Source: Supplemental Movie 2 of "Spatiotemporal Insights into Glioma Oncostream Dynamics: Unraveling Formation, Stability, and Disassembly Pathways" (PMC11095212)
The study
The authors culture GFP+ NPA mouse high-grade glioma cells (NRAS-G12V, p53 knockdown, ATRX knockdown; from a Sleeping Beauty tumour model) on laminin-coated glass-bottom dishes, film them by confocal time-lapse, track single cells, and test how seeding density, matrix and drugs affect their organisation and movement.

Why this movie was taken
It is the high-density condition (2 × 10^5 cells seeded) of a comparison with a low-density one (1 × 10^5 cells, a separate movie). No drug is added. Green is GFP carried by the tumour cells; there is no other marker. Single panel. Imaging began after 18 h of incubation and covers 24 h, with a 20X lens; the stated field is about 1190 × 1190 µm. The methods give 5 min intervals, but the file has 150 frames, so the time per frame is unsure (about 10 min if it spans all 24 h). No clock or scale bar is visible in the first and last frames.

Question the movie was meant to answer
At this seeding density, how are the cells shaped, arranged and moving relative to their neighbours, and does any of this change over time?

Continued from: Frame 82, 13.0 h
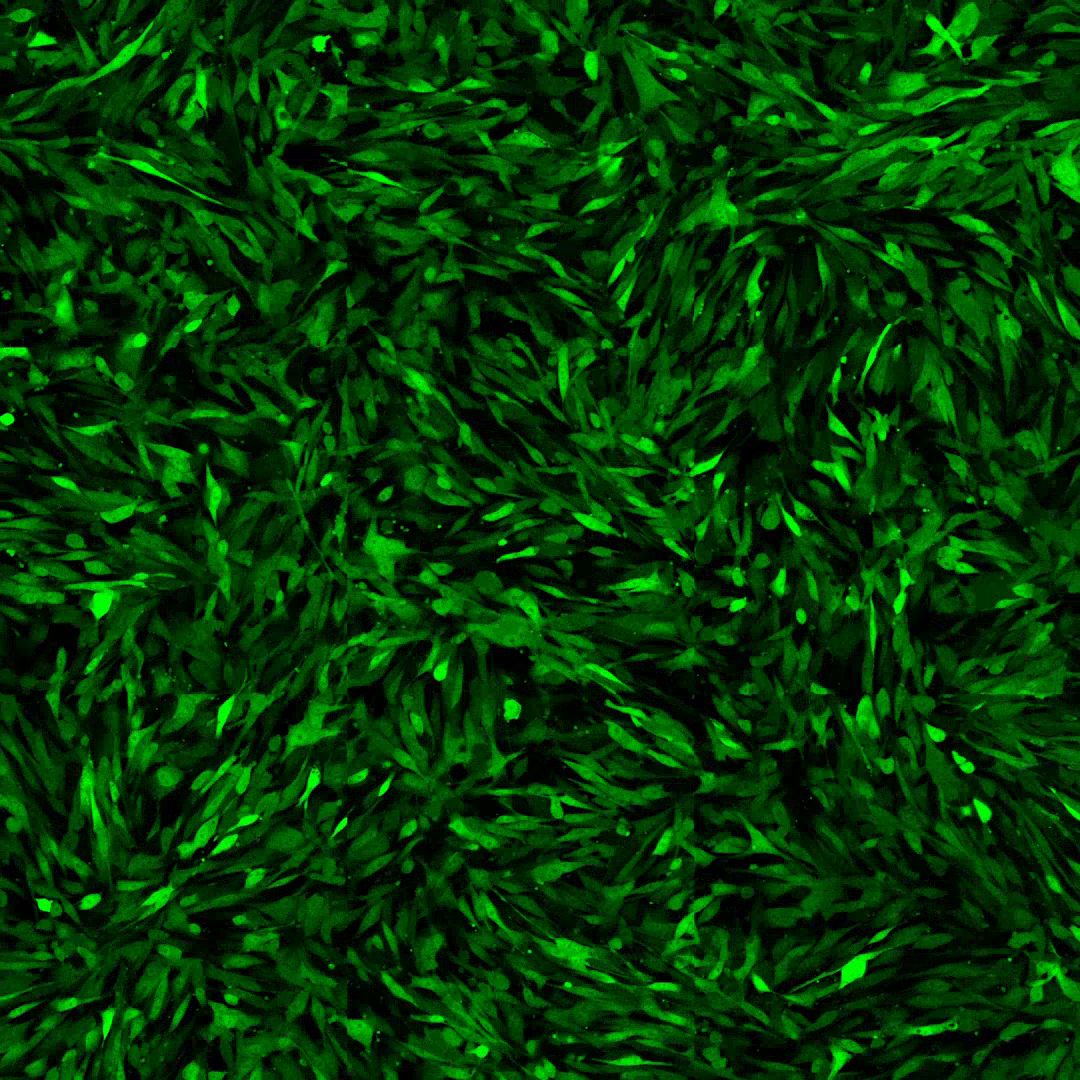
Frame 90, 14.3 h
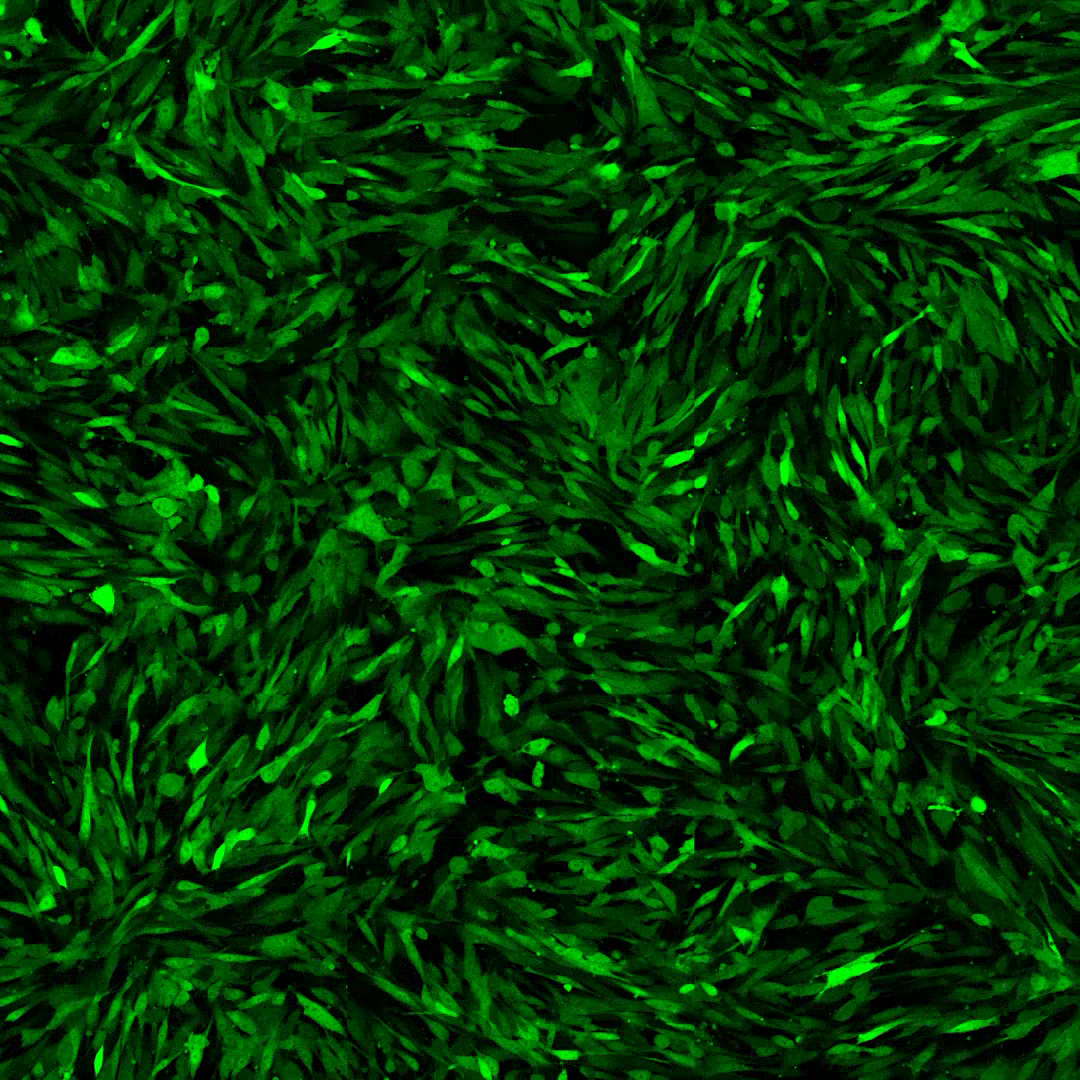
The glioma cells extend long-range order in one area while crowding into compact shapes at its edge. Below and left of the giants, mixed shapes become a broad diagonal field of parallel spindles, clearest from about 13.7 h. Where it meets the shallower band below, several bright spindles shorten into a compact cluster by 13.5–13.9 h, after which some lengthen again by 14.2 h. Neighbours lying across their path could block extension there, but the field's heading remains unclear.

In the gap below the giants, a ragged compact cell becomes a spindle by about 13.7 h and rounds again by 14.2 h, ending almost where it began. Transient adhesion and contraction fit this better than mitosis, though a change of occupant is possible. A true division looks different: in the shallow-axis patch at far left, a cell rounds at about 13.5 h and is two by 13.7 h, the daughters lying side by side along that patch's axis.

The steep right-hand column proves less stable: its very long, thin profiles last until about 13.9 h, then give way to shorter, more oblique cells. The upper-right arch and the fan beneath it persist, and a gap opens at upper centre. I still see no sustained circulation.

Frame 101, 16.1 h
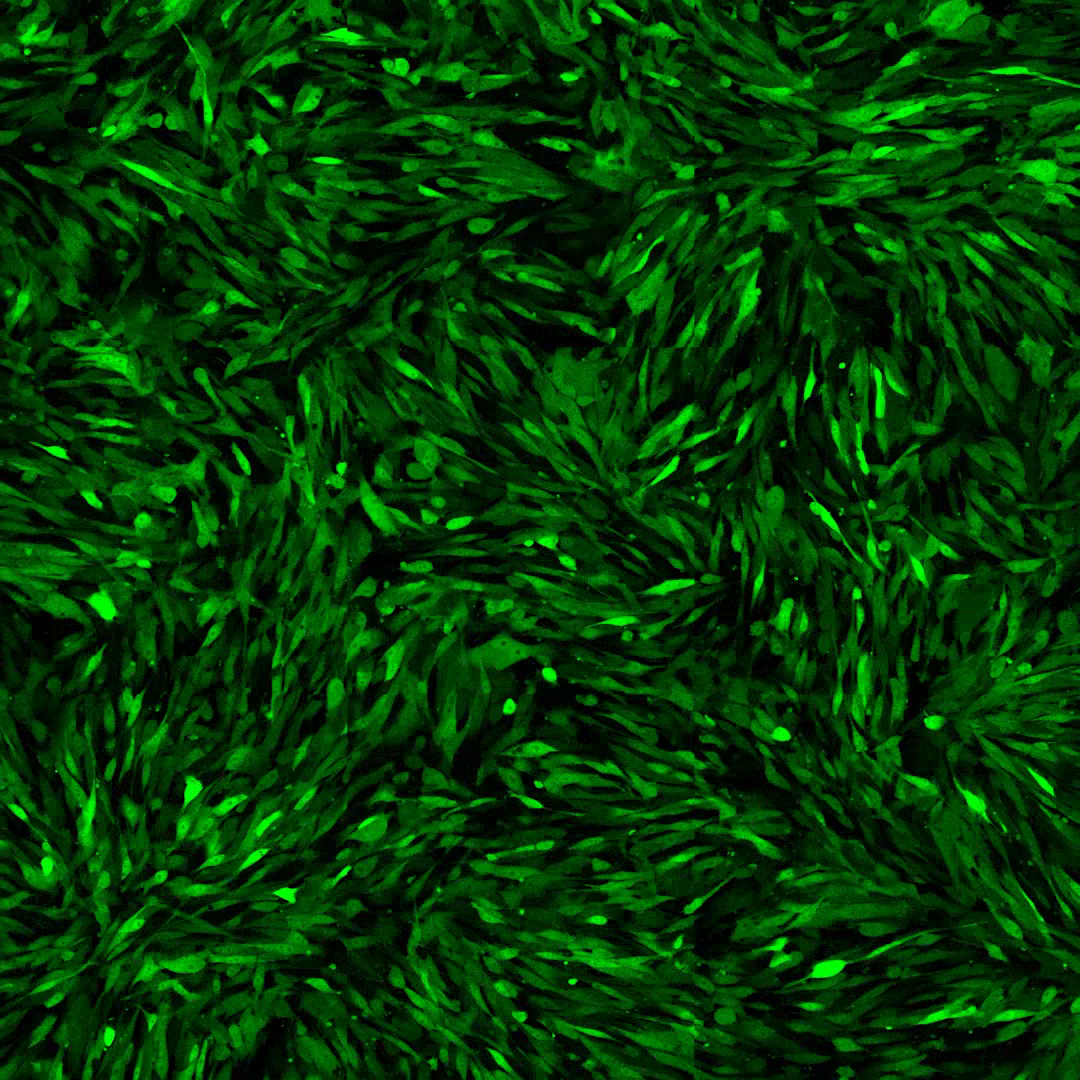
The glioma cells extend their long-range order. Below and left of the giants, the diagonal field becomes a nearly continuous sweep of slender spindles, clearest from about 15.5 h, bending toward the lower-left fan. Alignment with neighbours probably lets each new spindle reinforce the shared axis.

The shared axis now steers movement without giving it one heading: tracked bright cells run mainly along the local axis, yet moving neighbours within about 75 µm head opposite ways nearly as often as the same way. Speeds differ too. At the field's base, a bright cell compacts by about 15.0 h, then appears to turn along the shallower band and end about 80 µm from its 14.7 h site, while a bright triangular cell only about 100 µm away shifts early, then stays put.

In the lower shallow band, cells round up and divide at about 15.5 and 15.9 h, and both daughter pairs lie along the band.

In the gap below the giants, the compact cell stays rounded and undivided, and a second, already compact by 15.0 h, lies about 50 µm away. Weak attachment, injury or mitotic delay could explain both.

The right-hand column rebuilds its steep spindles, so its earlier loosening was reversible. The upper-right arch and fan persist without visible circulation.

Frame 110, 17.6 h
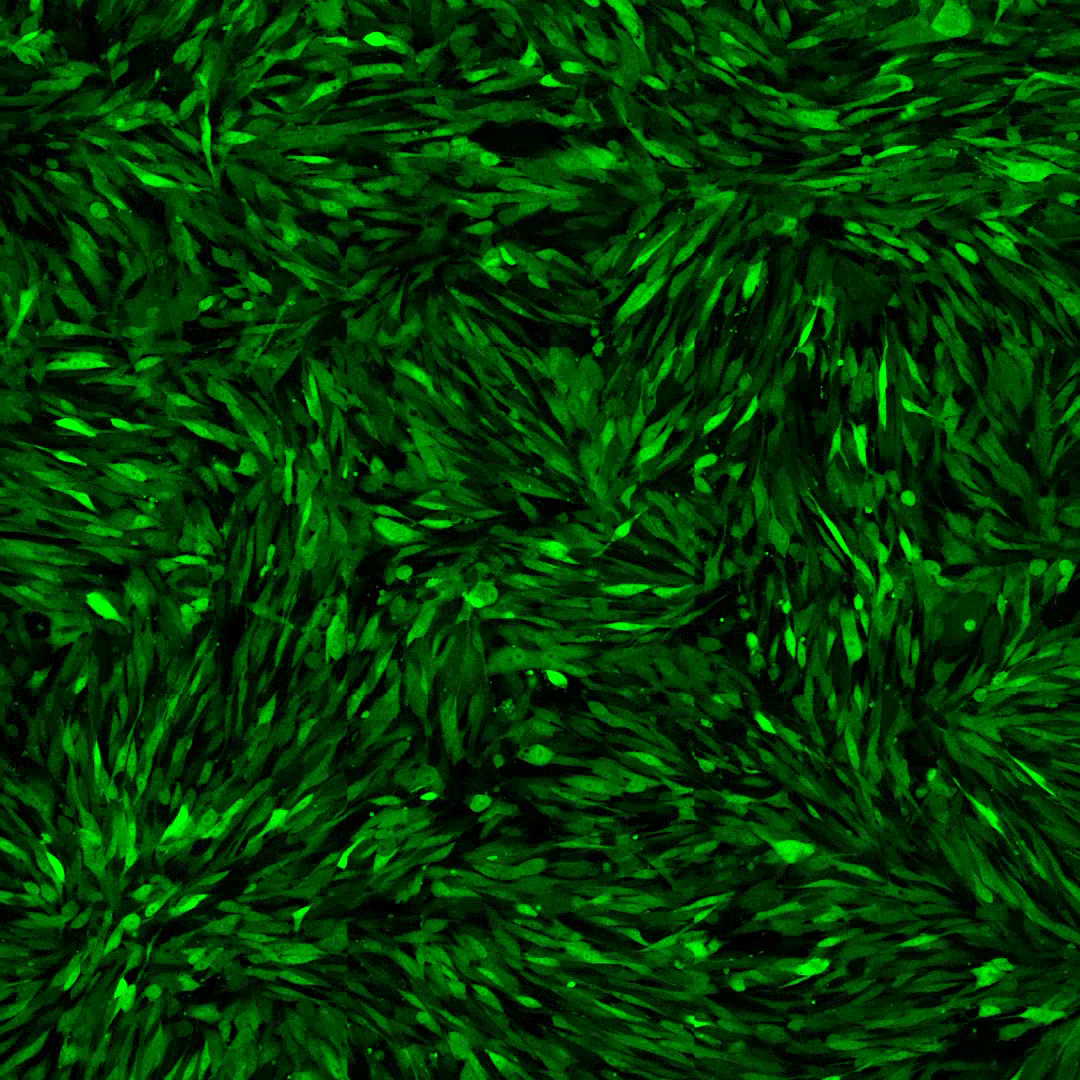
One of the two compact glioma cells in the gap below the giants probably dies. It stays rounded until about 16.8 h, shrinks by 17.1 h, and breaks into dim GFP specks at the same site by 17.2–17.4 h. Fragmentation of an apoptotic cell would explain this; lysis is possible, and no daughters appear. For this cell, the earlier suggestion of injury now looks better than mitotic delay. The second keeps its bright, compact body nearby, so the two need not share a fate.

By contrast, a spindle at the lower edge rounds up and by 16.8 h has split into two bodies about 20 µm apart along the local axis, so loss and division go on in the same ordered layer.

Below and to the right of the compact cells, a bright diagonal spindle appears to travel while shortening into a broad polygon, so shape change and net travel can occur together.

Order tightens around these events. Spindles in the shallow band converge where they meet the steep right-hand column, and the lower-left fan looks more star-like, as expected when incompatible axes meet at an orientation defect. A sharply bounded gap opens at upper centre, so dense packing still leaves local free space. The upper-right arch persists without visible circulation.

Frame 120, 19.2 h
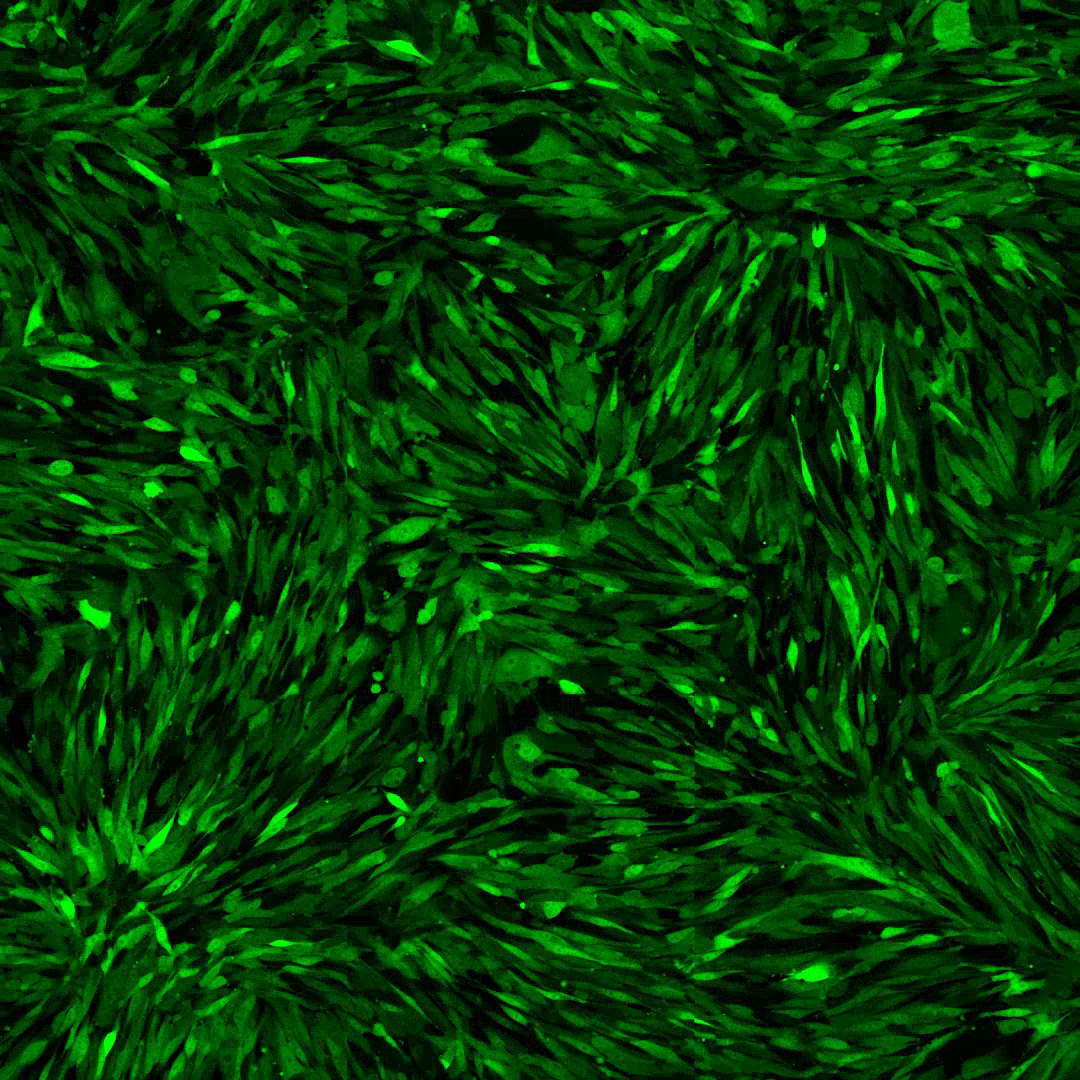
A few glioma cells now show a sustained heading within the ordered layer. In the fan beneath the upper-right arch, one bright spindle climbs toward the crest, covering roughly 90 µm by 19.2 h before becoming compact. A second, lower in the column, appears to travel some 70 µm the same way and ends with a thin process pointing ahead. Contact guidance along parallel flanks would favour such straight runs. Yet a long spindle less than 100 µm away barely moves, so the column is not advancing as one stream.

The dark gap at the crest lasts until about 18.8 h, then largely fills as cells reach it. This fits cells migrating or spreading into free space at an orientation defect, though the defect itself hardly shifts.

In the diagonal field left of the giants, two cells round up and divide, one by 18.8 h and one by 19.2 h; the first pair re-spreads within half an hour.

The surviving compact cell below the upper giant draws out into a short lens from about 18.5 h without dividing, so it can still spread. That giant shows two nuclear outlines, so it may be binucleate, although two overlapping cells could look the same. The lower-left fan sharpens into a star of spindles converging on one area, while the upper-central gap narrows.

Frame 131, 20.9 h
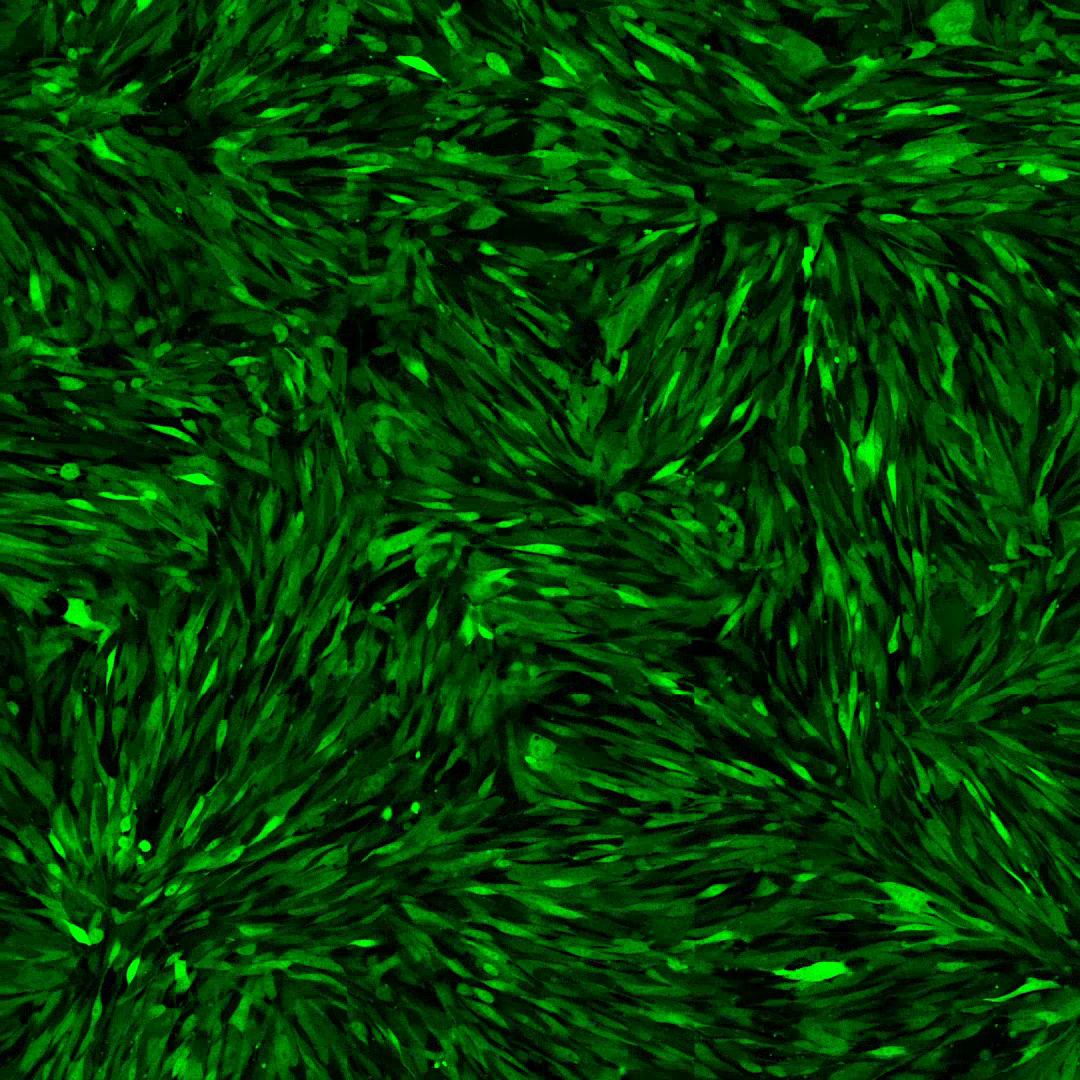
Cells are dividing inside the ordered layer. On the lower-left star's flank, a bright spindle shortens from 20.5 h, rounds by 20.8 h and splits in two by 20.9 h; a neighbour beside it appears to divide at the same time, so these small round bodies are best read as mitotic daughters. At far left a third cell divides by 20.9 h, its daughters lying along their neighbours' axis.

Domains meet more sharply while individuals still move independently. At mid-field, below and left of the arch, spindles converge more tightly on one node. Right of the giants, rounder cells and free space partly give way to diagonal spindles joining the shallow band to the steep column. Low in that sweep, a bright cell advances about 50–60 µm along the shared axis, then spreads into a many-cornered shape, while higher in the band an aligned bright spindle barely moves for the last hour. Beneath the arch's crest, bright cells form a steep file, without visible circulation.

The surviving compact cell below the upper giant begins to shrink at about 19.8–20.0 h, and its GFP falls by roughly 40% in one frame at 20.8 h, with no daughters seen. Delayed death now seems likelier, though overlap or defocus is possible. The upper giant becomes indistinct under smaller bright bodies; a second large cell below it stays distinct.

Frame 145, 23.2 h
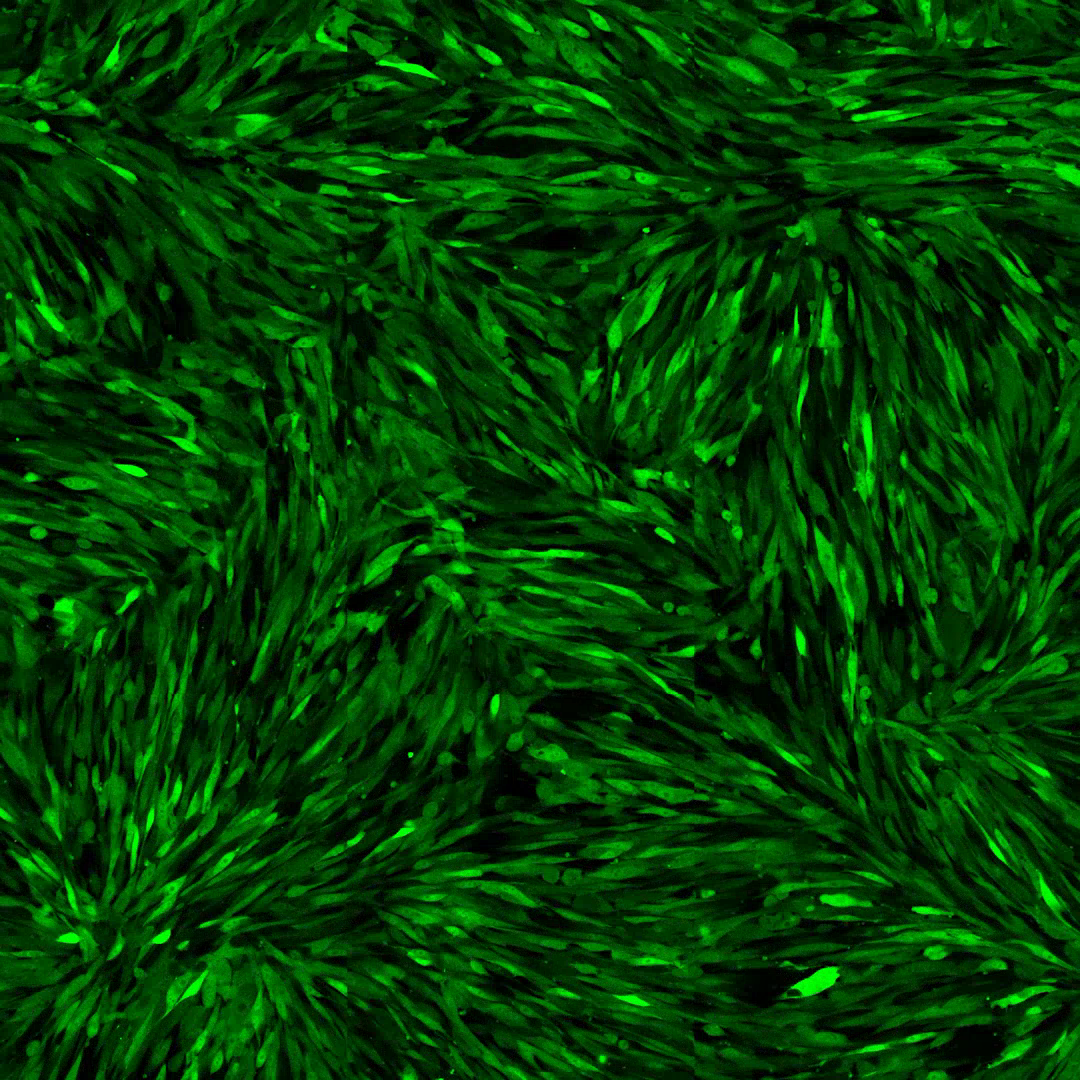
The glioma cells keep tightening the lower-left star, where slender spindles now run almost unbroken toward the node. The round daughters formed on its flank become spindles lying end to end along the shared axis by about 21.6–21.9 h, so dividing cells rejoin the pattern within an hour. A bright compact body close to the node lasts until about 22.9 h, then tapers along the same axis by 23.2 h, which argues against death for that cell.

More divisions follow the local axis: in the steep right-hand column a bright spindle rounds and splits by 22.4 h with its daughters stacked along the column, and one in the fan beneath the crest divides by 23.2 h. Alignment also proceeds without travel: a many-cornered cell in the column narrows into a long spindle almost in place, probably as neighbours limit sideways protrusion. A bright polygonal cell between domains at left barely moves as spindles rearrange around it.

A gap opens by 22.9 h where bent spindles meet upright ones, and another widens at lower right, so stable order coexists with local retraction. The lower of the two large cells shrinks to a small irregular profile beside a gap, through contraction or overlap. The arch and fan hold position, still without visible circulation or a common stream.

